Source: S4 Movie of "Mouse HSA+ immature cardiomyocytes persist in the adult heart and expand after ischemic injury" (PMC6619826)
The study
The authors use surface markers, including HSA (CD24) and Caveolin-3, to sort subsets of mouse heart muscle cells at different ages and compare their properties.

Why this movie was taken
To examine the behaviour of HSA+ cells sorted from neonatal mouse hearts and cultured for up to a week on fibronectin/gelatin-coated plates. One adherent cell is shown in a single greyscale transmitted-light panel, with no fluorescent marker. No treatment is mentioned for the culture. The printed clock is minute:second according to the caption and runs from 00:00 to 01:02 over 63 frames, about 1 s apart. Scale bar 20 µm according to the caption (the related figure legend gives 10 µm).

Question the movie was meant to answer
Does the cultured HSA+ cell show any movement or change of shape over about one minute, and if so where and with what timing?

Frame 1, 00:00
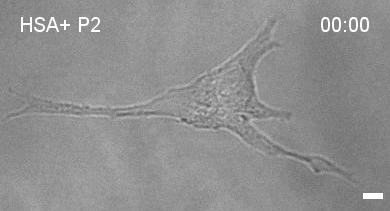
This HSA+ cell, sorted from a newborn mouse heart, has spread on fibronectin/gelatin and is holding itself stretched between several anchorage sites. It sends out one long arm that forks at its tip, a second long arm on the opposite side, and shorter processes from a broad body. The smoothly concave edges between processes suggest an actomyosin cortex pulling against integrin adhesions at the tips. The granular centre is probably rich in organelles such as mitochondria, but neither a nucleus nor sarcomere striations can be identified in this unlabelled view, so the frame alone does not prove a muscle identity.

Neonatal cardiomyocytes in culture often beat spontaneously: membrane depolarisation admits calcium, the sarcoplasmic reticulum releases more, and myosin shortens the sarcomeres until calcium is pumped away. No neighbour touches this cell in the field, so any rhythmic twitch would probably be paced from within. It would tug the body and arms repeatedly and then relax, whereas crawling or retraction would be slow and directional.

One image cannot show whether the cell is beating or at rest. Sampling about once a second could also miss or alias fast beats. The companion file listed as P2 carries a P4 label, so the two files were probably swapped and this cell is probably P2, as its own label says.

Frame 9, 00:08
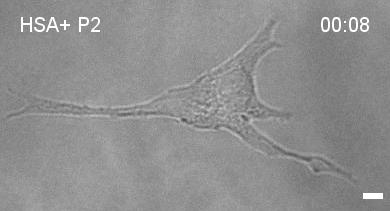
The HSA+ cell twitches once in these eight seconds, at 00:05, and is relaxed in every other sample. For that one sample the body shortens: the base of the forked arm is drawn into the body by about 1 µm (by the 20 µm scale bar, half that if the bar is 10 µm), while the concave edge and the root of the opposite arm are drawn the other way, toward the forked arm. The free margin of the body between the two long arms bulges outward. By 00:06 everything is back.

Movement that converges on the body while the tips of both long arms stay fixed is what internal shortening produces; stage drift would move the tips too. Myosin is probably shortening myofibrils in the body and stretching the arms, which act as elastic tethers to adhesions that hold. A calcium rise is the likely trigger, but neither calcium nor sarcomeres are visible. Between 00:00 and 00:04 and again from 00:06 to 00:08 the outline is steady, so the cell neither crawls nor retracts. One twitch does not give a rhythm, and briefer ones could fall between samples.

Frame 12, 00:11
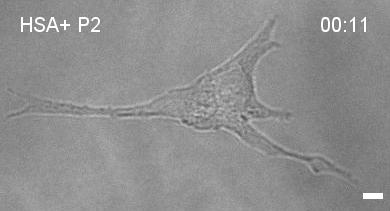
The HSA+ cell twitches again, and is caught shortened in two successive samples, 00:10 and 00:11, after resting at 00:08 and 00:09. The deformation repeats that of 00:05: the base of the forked arm is drawn into the body, the concave edge and the root of the opposite arm shift toward it, and the free margin between the long arms bulges outward. The displacement is somewhat smaller at 00:10 than at 00:11, and the tips of both long arms stay anchored.

The same pattern appearing twice makes spontaneous contraction the best explanation, with myosin shortening the body against adhesions that do not slip. Two successive shortened samples could be one contraction lasting about a second or two separate beats, and this sampling cannot tell them apart. The tip of the larger short process gains a faint extra point at 00:11, too weak yet to call a protrusion.

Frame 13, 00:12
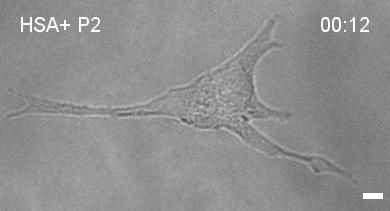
The HSA+ cell relaxes between 00:11 and 00:12. The base of the forked arm and the granules beside it slide back toward the forked arm, the concave edge and the root of the opposite arm ease outward, and the free margin between the long arms draws in again. The tips of the long arms do not move. The cell regains the form it had at 00:08 and 00:09, as an elastic body does when myosin lets go and the stretched arms and cortex pull it back; calcium removal probably ends the contraction but cannot be seen.

Complete return within about a second rules out crawling or retraction as the cause, since neither would reverse so fast or restore the same outline. With the twitch at 00:05, this is the second cycle of shortening and recovery, five or six seconds apart, though beats between samples may have been missed.

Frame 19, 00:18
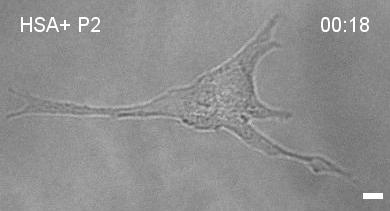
The HSA+ cell rests from 00:12 to 00:17 and is caught in another twitch at 00:18. Its body shortens in the pattern of 00:05 and 00:11, slightly less strongly: the base of the forked arm and the granules near it move away from the forked arm's tip, the concave edge and the root of the opposite arm move toward it, and the free margin between the long arms bulges outward. The tips of the long arms stay pinned. Opposed movements that meet in the body fit myosin shortening between fixed adhesions.

A slower change accompanies this. From about 00:12 a small nub becomes clear a few micrometres beyond the tip of the larger short process, and it persists through rest and twitch alike. Actin-driven protrusion, such as a filopodium or small ruffle, could make it, although a gradual focus change could also bring an existing thin tip into view. Its persistence separates it from the twitches, which come and go within a sample.

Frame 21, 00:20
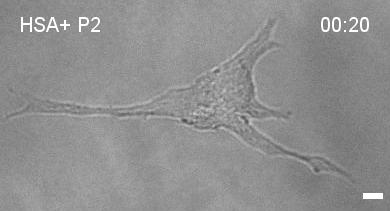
The HSA+ cell relaxes at 00:19 and is shortened again at 00:20. At 00:20 the base of the forked arm lies drawn into the body, the concave edge and the root of the opposite arm are shifted toward it, and the free margin between the long arms bulges, the same form as at 00:05, 00:11 and 00:18. Myosin shortening a pinned body remains the likely cause, probably driven by a calcium rise that cannot be seen.

Not all of the change is contraction. Between 00:19 and 00:20 the background brightness and the fine detail of every arm, including parts that never move in a twitch, change together, so the recording was probably refocused, interrupted or joined here. The kink in the concave edge, the new granule pattern and the sudden absence of the nub at the tip of the larger short process therefore cannot be read as cell movement, and the two seconds between the shortened samples at 00:18 and 00:20 may not be a true interval.

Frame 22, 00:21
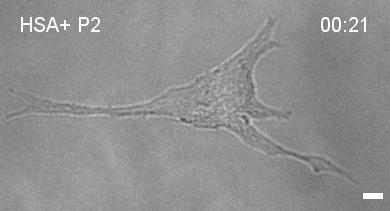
The HSA+ cell relaxes between 00:20 and 00:21. The base of the forked arm and the granules on the free margin slide back toward the forked arm, that margin draws in and flattens, and the concave edge and the root of the opposite arm ease outward, while the tips of the long arms stay at their anchorage sites. Release of myosin as calcium is pumped away would let the stretched arms pull the body back, though the calcium step is inferred and sarcomeres still cannot be seen.

This return is the mirror image of the shortening seen at 00:05, 00:11 and 00:18, so repeated beating is now the best reading of this cell. The changed granule texture and contrast that appeared at 00:20 do not revert with the body. That separates the two: the shape change was a reversible contraction, whereas the texture change came from the optics or a break in the recording.

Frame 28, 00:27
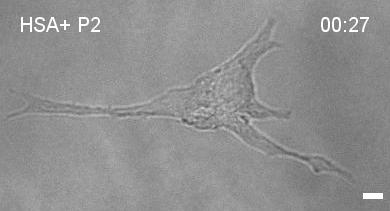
The HSA+ cell twitches at 00:27, after resting from 00:21 to 00:26 with body, margins and processes in nearly the same form. The base of the forked arm and the granules beside it move away from the forked arm's tip, the concave edge and the root of the opposite arm shift slightly toward it, and the free margin between the long arms bulges outward. The tips of the long arms stay anchored. The shift across the body amounts to about a micrometre, roughly 2% shortening.

The form and strength match the earlier shortened samples closely, as expected if one set of myofibrils contracts against one set of adhesions each time. The concave edge keeps its smooth curve while it shifts, so its smoothness does not mean a weaker beat. Unlike 00:20, no change of focus or illumination accompanies this event, which strengthens contraction as its cause. A rest of six seconds suggests slow or irregular pacing, unless beats fall between samples.

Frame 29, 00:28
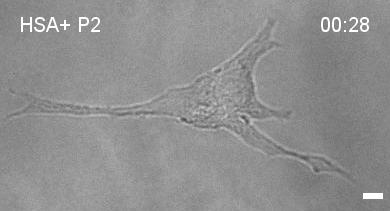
The HSA+ cell relaxes between 00:27 and 00:28. The free margin of the body draws in and flattens, its dark granules and the base of the forked arm settle back toward the forked arm, and the concave edge and the root of the opposite arm ease back outward. The tips of the long arms hold still, so the movement is confined to the body and the inner parts of its processes, between fixed adhesions.

A return within about a second fits calcium being pumped away and myosin letting go, while the stretched arms and cortex pull the margin taut. Crawling would not reverse so fast, and no focus change accompanies the return. The same shortening and recovery have now occurred several times since 00:05, so spontaneous beating is well supported by the mechanics, although calcium and sarcomeres remain unseen. The rate is still open, because sampling once a second could miss most beats.

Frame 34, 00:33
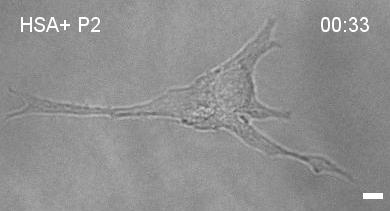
The HSA+ cell beats twice in these five seconds, at 00:29 and 00:33. It is shortened at 00:29, relaxed from 00:30 to 00:32, and shortened again at 00:33, which gives the strongest displacement so far. Each time the base of the forked arm is drawn into the body, the concave edge and the root of the opposite arm move toward it, and the free margin between the long arms bulges outward. The tips of both long arms stay fixed, so the arms must stretch slightly as the body shortens.

Together with 00:27, these beats are two and four seconds apart, closer than the earlier ones. The pacing is therefore irregular as sampled, or a faster rhythm is being caught only when a sample happens to fall on a contraction. A rounded, finely granular area beside the concave edge is possibly the nucleus, with coarser organelles gathered toward the free margin.

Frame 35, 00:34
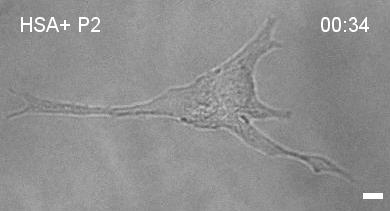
The HSA+ cell relaxes between 00:33 and 00:34. The base of the forked arm and the granules on the free margin move back toward the forked arm, the margin draws in, and the concave edge and the root of the opposite arm ease outward. The tips of the long arms stay in place. The cell returns to the resting form of 00:32 even though the contraction at 00:33 was its strongest so far, so its adhesions held and the body is elastic enough to recover within about a second. Calcium removal and myosin release would explain the quick return, though neither can be seen.

The last three shortened samples, 00:27, 00:29 and 00:33, are unevenly spaced, so they do not define a pacemaker interval. The rounded area beside the concave edge remains discernible after relaxation, which makes a nucleus there somewhat more likely.

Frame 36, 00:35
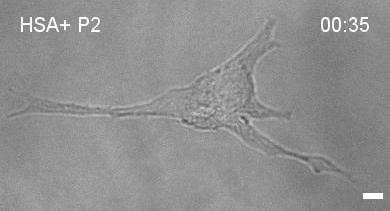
The HSA+ cell twitches again at 00:35, one second after it was fully relaxed. The base of the forked arm and the granules beside it move away from the forked arm's tip, the root of the opposite arm moves slightly toward it, and the free margin between the long arms bulges outward. The tips of the long arms stay anchored. Myosin shortening inside a pinned body, probably triggered by a calcium rise, would give this pattern each time, whereas crawling would not keep returning to the same form.

Shortened samples at 00:27, 00:29, 00:33 and 00:35 now form a cluster with gaps of two, four and two seconds. The displacement is nearly as large each time, and the samples between show the cell at rest rather than half shortened. Each contraction is thus complete and brief, rather than a graded or sustained squeeze. Sampling once a second cannot tell a short irregular burst from a steadier, faster beat.

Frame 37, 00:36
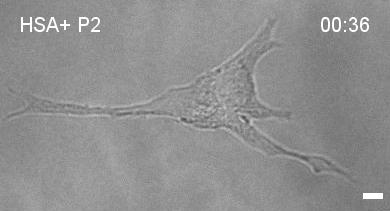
The HSA+ cell relaxes between 00:35 and 00:36. The dark granules on the free margin and the base of the forked arm slide back toward the forked arm, the margin draws in and smooths, and the root of the opposite arm eases back the other way. The tips of the long arms stay anchored.

The side of the body next to the forked arm moves most, by about a micrometre, and the opposite side less and in the reverse direction. Such uneven, opposed movement cannot come from stage drift and fits shortening and re-lengthening within the body. Myosin is probably releasing as calcium is pumped away, letting the stretched arms pull the body back, though neither step is visible. The forked-arm side may move more because its long, thin arm is a softer tether than the shorter processes.

The alternation from 00:33 to 00:36 shows shortened and relaxed phases about a second apart, which could be a burst of beats or faster, aliased beating.

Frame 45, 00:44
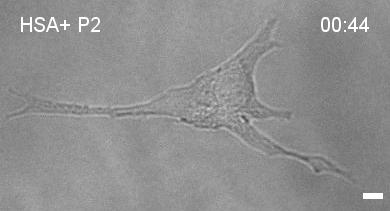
The HSA+ cell stays relaxed for these eight seconds, with no sample shortened after 00:35. The concave edge keeps its arc, the free margin between the long arms and the root of the opposite arm hold their form, and all the tips stay anchored. Adhesion and resting tension probably remain in balance, and the fine granules shift only slightly.

This pause contrasts with the cluster of beats from 00:27 to 00:35. A pacemaker that fires irregularly would explain it, and in other murine heart-cell cultures beat intervals fluctuate widely with occasional long pauses (PMC9541716). Beating close to once a second, nearly in step with the sampling, could also hide every contraction for a while. The pause does not weaken the earlier beats, whose pattern and recovery were the same each time.

The rounded, finely granular area beside the concave edge is discernible in the same place during this rest, making a nucleus there more likely, though still unproven without a stain.

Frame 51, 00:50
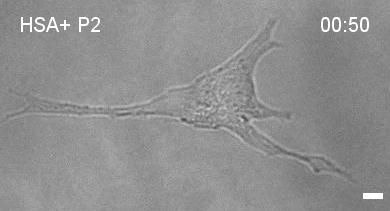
The HSA+ cell stays relaxed from 00:44 to 00:50, extending its pause to fifteen seconds. The base of the forked arm, the free margin between the long arms, the concave edge and all the tips keep their positions, so nothing repeats the converging movement of the earlier beats. At 00:50 a blurred, out-of-focus particle lies near the forked arm and alters the look of its shoulder, but the cell itself does not shorten.

Such a long rest shows that the stretched outline needs no beating to maintain it; steady cortical tension and adhesion are probably enough. The cell may be between bursts of an irregular pacemaker, or its beats may be falling between samples. Rest between contractions is not loss of contractility, and this view cannot say whether the membrane is firing without visible shortening.

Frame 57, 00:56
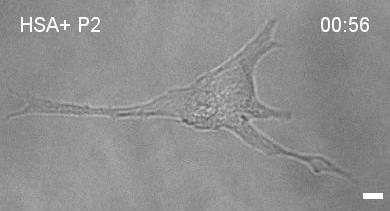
The HSA+ cell beats at 00:56, ending a run of twenty samples, from 00:36 to 00:55, without a contraction. The base of the forked arm and the granules beside it move away from the forked arm's tip, the concave edge and the root of the opposite arm shift toward it, and the free margin between the long arms bulges. The tips of the long arms stay fixed. The displacement is slightly smaller than in the cluster around 00:33 but has the same pattern, so the same contractile structures are probably shortening the body.

At 00:53 the granules on the forked-arm side of the body shift slightly toward the forked arm for one sample, while the arm bases and margins barely move. This lacks the converging pattern of a beat; local organelle movement or a small focus change would explain it better. Resumed beating after a long pause fits an irregular internal pacemaker, or aliasing of a faster rhythm at one sample per second.

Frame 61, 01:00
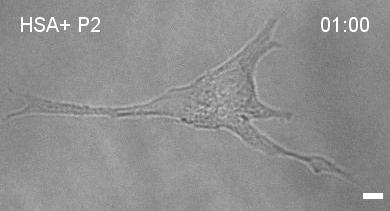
The HSA+ cell relaxes between 00:56 and 00:57 and rests until 01:00. The base of the forked arm and the granules beside it return toward the forked arm, the free margin of the body draws in to a flatter line, and the concave edge and the root of the opposite arm ease outward; the outline then stays almost unchanged. This completes the beat at 00:56: myosin probably lets go as calcium is pumped away, and tension from the anchored arms pulls the margin straight. Neither step is visible.

Recovery is as quick after the long pause as it was in the earlier cluster, so the pause has not visibly slowed relaxation, as far as one sample per second can show. All the tips hold, so the cell neither crawls nor retracts.

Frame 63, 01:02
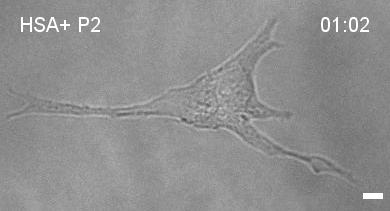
The HSA+ cell ends the minute relaxed, stretched between the same adhesions. From 01:00 to 01:02 the concave edge, the flat free margin, the root of the opposite arm and the process tips stay in place, so cortical tension and anchorage probably balance. Small changes in granule texture occur without any movement of the margins and are not contractions.

Over the minute the cell was caught shortened in ten samples: 00:05, 00:10, 00:11, 00:18, 00:20, 00:27, 00:29, 00:33, 00:35 and 00:56. The same converging deformation returned each time, with fixed long-arm tips and recovery within about a second of the last shortened sample, so repeated spontaneous contraction is the best explanation. The rhythm stays unresolved, because one sample per second can miss or alias beats, and because the recording has a break between 00:19 and 00:20. Neither calcium nor sarcomeres are visible, so the myosin mechanism is inferred from the mechanics.

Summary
This HSA+ cell, sorted from a newborn mouse heart, stays stretched between adhesions at the tips of two long arms and several short processes, and beats. It is caught shortened in ten samples: 00:05, 00:10, 00:11, 00:18, 00:20, 00:27, 00:29, 00:33, 00:35 and 00:56. Each time the base of the forked arm is drawn into the body, the concave edge and the root of the opposite arm move the other way, and the free margin between the long arms bulges outward. The long-arm tips stay fixed, and the cell is back in its resting form by the sample after each contraction. Movement reaches about 1.3 µm by the 20 µm scale bar (half that if the bar is 10 µm), or roughly 2% shortening of the body. Myosin shortening a pinned body is the likely cause; calcium, sarcomeres and force cannot be seen. Between 00:19 and 00:20 focus, illumination and fine detail change everywhere at once. The last frame leads smoothly into the first, so the recording probably began at 00:20 and its two parts were joined in the wrong order.

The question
The movie shows movement and its place clearly, but its timing only in part. The cell makes small, reversible contractions of the body and the inner parts of its processes, and does not crawl or retract. The one slower change is a nub that appears a few micrometres beyond the tip of the larger short process from about 00:12 to 00:19; it may be a small protrusion or a thin tip coming into focus. Its absence at 00:20 falls on the break and is not a retraction. Shortened samples cluster from 00:27 to 00:35 and are absent from 00:36 to 00:55. One sample per second cannot separate irregular beating from a faster, aliased rhythm. The companion file listed as P2 carries a P4 label, so the files were probably swapped and this cell is probably P2.

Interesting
First, the body shortens while the long-arm tips stay fixed, so the arms must stretch. The contraction may be nearly isometric, with more force than the outline suggests. I am confident of the pattern, less so of the force. Traction force microscopy, with and without the myosin inhibitor blebbistatin, would test it.

Second, the cell is almost always either fully shortened or at rest, with few intermediate samples. Each beat may therefore shorten quickly and hold briefly, but ten samples are few, so confidence is low. Isolated embryonic mouse heart cells have mean beat intervals of 0.12 to 5.3 s (PMC8178324), so near-once-a-second beating drifting in and out of step with the sampling could give both the cluster and the pause. Irregular firing with pauses is also known in murine cultures (PMC9541716). Calcium and motion imaging at 50 frames per second or more would separate these.

Third, a rounded, finely granular area beside the concave edge may be an off-centre nucleus. It is seen in both shortened and relaxed samples, and its clarity changes with focus over the movie rather than with beating. Confidence is moderate; a live DNA dye and a sarcomere reporter would test it.

